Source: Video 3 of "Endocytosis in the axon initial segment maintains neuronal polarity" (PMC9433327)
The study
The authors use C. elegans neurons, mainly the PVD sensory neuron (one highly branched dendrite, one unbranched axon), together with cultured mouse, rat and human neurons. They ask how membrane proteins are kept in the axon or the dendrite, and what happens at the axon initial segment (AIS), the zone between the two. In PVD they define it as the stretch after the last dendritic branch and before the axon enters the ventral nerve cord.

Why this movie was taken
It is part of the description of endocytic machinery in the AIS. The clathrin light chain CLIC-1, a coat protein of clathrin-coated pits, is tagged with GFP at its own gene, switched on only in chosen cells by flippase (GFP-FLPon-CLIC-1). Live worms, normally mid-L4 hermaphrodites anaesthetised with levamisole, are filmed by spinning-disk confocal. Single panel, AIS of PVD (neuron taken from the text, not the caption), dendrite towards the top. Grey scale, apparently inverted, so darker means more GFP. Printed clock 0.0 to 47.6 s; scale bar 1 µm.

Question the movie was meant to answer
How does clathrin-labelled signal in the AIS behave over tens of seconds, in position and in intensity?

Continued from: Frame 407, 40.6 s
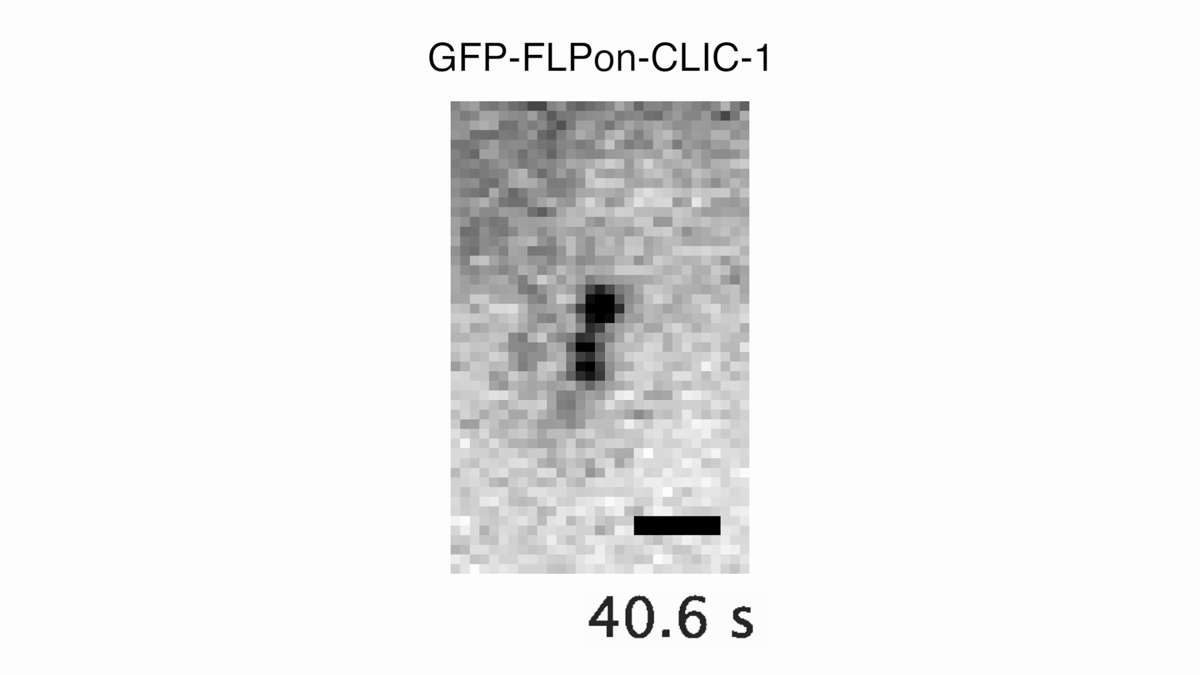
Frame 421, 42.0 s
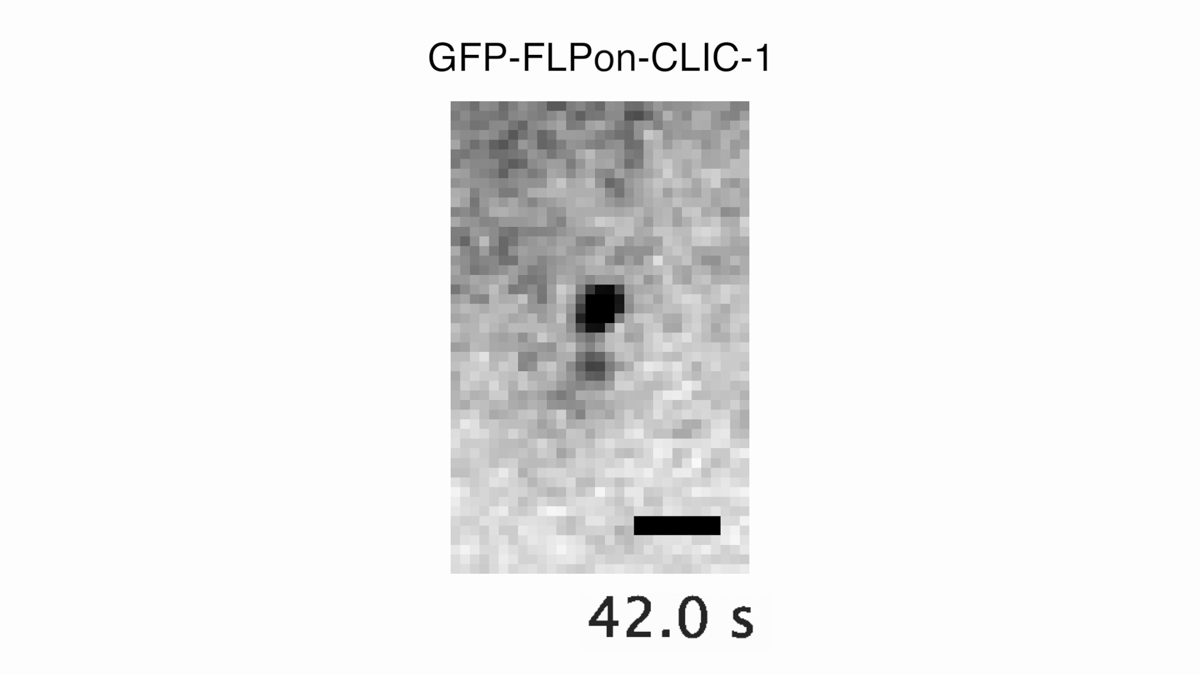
Clathrin toward the axon drops sharply while the strong assembly in the AIS enlarges. The dense point about 0.5 µm away disappears, and the partner loses its dark core but stays about 0.7 µm from the strong assembly. At the same time, the strong assembly's saturated CLIC-1 core widens and extends toward the side where the point lay. The point may therefore have been a small clathrin-bearing carrier or tubule end drawn into a larger endosome; covering that gap in 1.4 s needs only about 0.3 µm/s.

No crossing is caught, however, and the partner dims too, so local coat loss or a slight tilt of the neurite remains possible. A simple loss of focus should have dimmed every site, so it does not explain this change alone. The inverse tendency between the strong core and the band is seen again, but saturation still prevents testing whether clathrin is conserved between the sites.

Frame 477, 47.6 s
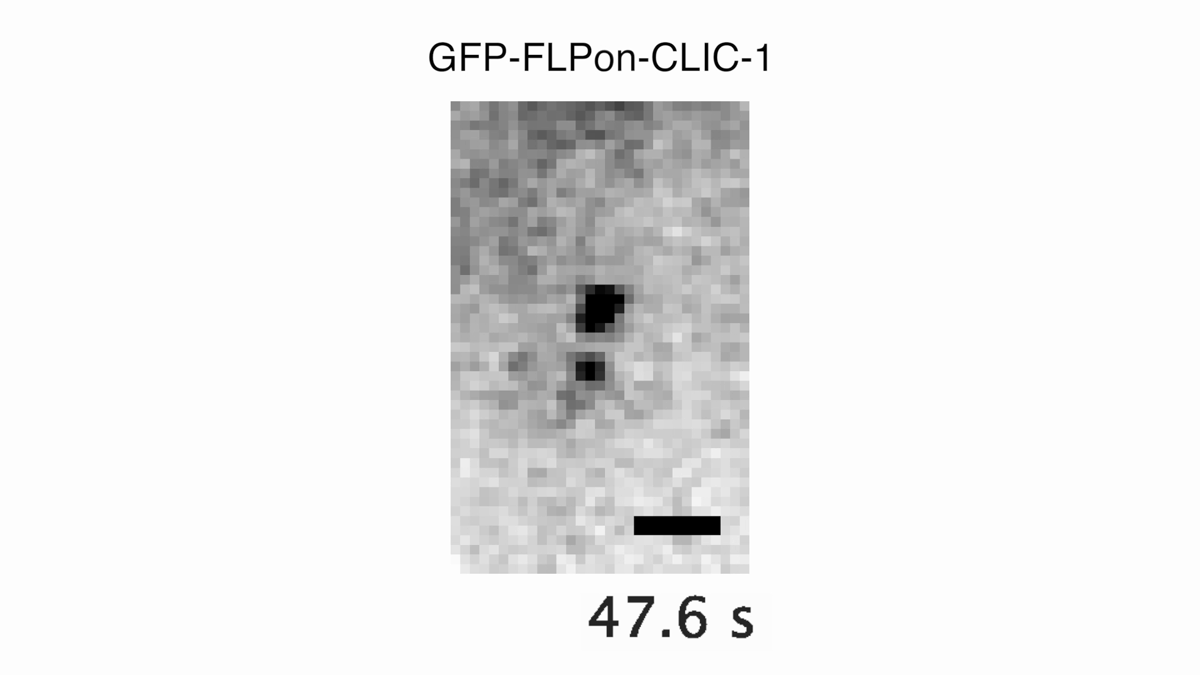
The smaller clathrin assembly in the AIS regains its coat signal in place, while the strong assembly stays large. The partner's CLIC-1 recovers a dark core by 43.4 s and keeps it to 47.6 s, still about 0.7 µm away, so the dimming at 42.0 s was brief. The strong core does not clearly shrink in return, so the inverse relation with clathrin on its axon side is only a loose tendency, and transfer between the sites remains unsupported. Weak signal still trails toward the third site, without a resolved carrier.

Over the whole movie, the AIS keeps two confined clathrin sites for nearly 48 s, with fluctuating signal, while one mobile vesicle comes in from the dendrite side, probably pauses at the strong site for about 4 s and probably goes on. The partner shows no progressive dimming, so bleaching does not explain its changes. Repeated recovery fits lasting endocytic patches or tethered endosomes. Yet 48 s does not exclude single pits: in the same study's AP-2 movie a spot in the AIS lasts a little over a minute, and clathrin structures in cultured rat dendrites have a median lifetime near 2.5 min (PMC8813055). Clathrin alone shows neither vesicle scission nor which cargo is taken up.

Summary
Clathrin, reported here by GFP on its light chain CLIC-1, coats membrane that is being sorted or taken in, either as pits at the plasma membrane or on endosomes. In the AIS of this PVD neuron, clathrin is concentrated in a few spots within about 1.5 µm of neurite. The strongest holds its place from 0.0 to 47.6 s. A weaker partner lies toward the axon, first about 0.5 µm away and, from about 2.8 s, mostly 0.65–0.85 µm away. It dims and recovers several times (dim at 12.6 and 42.0 s, strong again by 15.4 and 43.4 s). Weak clathrin between the two comes and goes, most clearly at 33.6 and 39.2–40.6 s. From 19.6 to 22.4 s a compact clathrin structure enters from the dendrite side, and by 23.8 s it has probably reached the strong assembly, which is about 60% larger until 26.6 s. At 28.0 s the assembly is back to its former size and a streak of clathrin runs along the axon, so the visitor probably moved on. The authors' caption likewise names stable endocytic structures and a mobile transport vesicle.

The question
The movie answers this partly. Position is the clearer half: the strong assembly stays put throughout (0.0, 12.6, 23.8, 33.6 and 47.6 s), and the partner stays within a short stretch after an early change of place. One strong mobile vesicle is seen, at roughly 0.6 µm/s between 19.6 and 21.0 s. The same study's movie of the dendritic protein DMA-1 also shows spots in the AIS that keep their places for about a minute. Intensity is less certain. The partner fluctuates by more than the noise over one to several seconds and does not fade progressively, but focus could contribute, and saturation hides changes in the strong assembly. Neither main assembly shows a complete appearance and loss; a much weaker spot on the dendrite side lasts only from about 12.6 to 15.4 s. Persistence for 48 s does not exclude ordinary coated pits, since an AP-2 spot in the AIS lasts a little over a minute in a companion movie. One AIS cannot show what is typical.

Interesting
1. Clathrin may recur at preferred places. The site about 0.5 µm from the strong assembly is occupied at 0.0–1.4 s and again at 39.2–40.6 s, and the third site, about 1.2 µm away, also recurs. These could be endocytic hot spots, perhaps set by the membrane skeleton. Confidence is low to moderate; longer movies with tagged AP2, dynamin and spectrin would test it.

2. A moving clathrin vesicle probably pauses at a fixed site for about 4 s and then goes on toward the axon (19.6–28.0 s). If so, the fixed clathrin does not simply capture what passes, and exchange of membrane or coat during the stop becomes a question. The inward movement is fairly sure, the stop probable, the departure moderately likely, as neither arrival nor exit is caught. Faster two-colour imaging with RAB-5, RAB-7 or Golgi-carrier markers, and kinesin or dynein mutants, would test it.

3. The strong assembly may be an endosome or pit cluster, since outside the visit its core still varies modestly and tends to be smaller when clathrin fills the gap to its partner. A tubule extending and retracting would do this, but so could slight tilts. Confidence is low; unsaturated imaging with endosome markers, super-resolution and photobleaching would measure its structure and clathrin exchange.

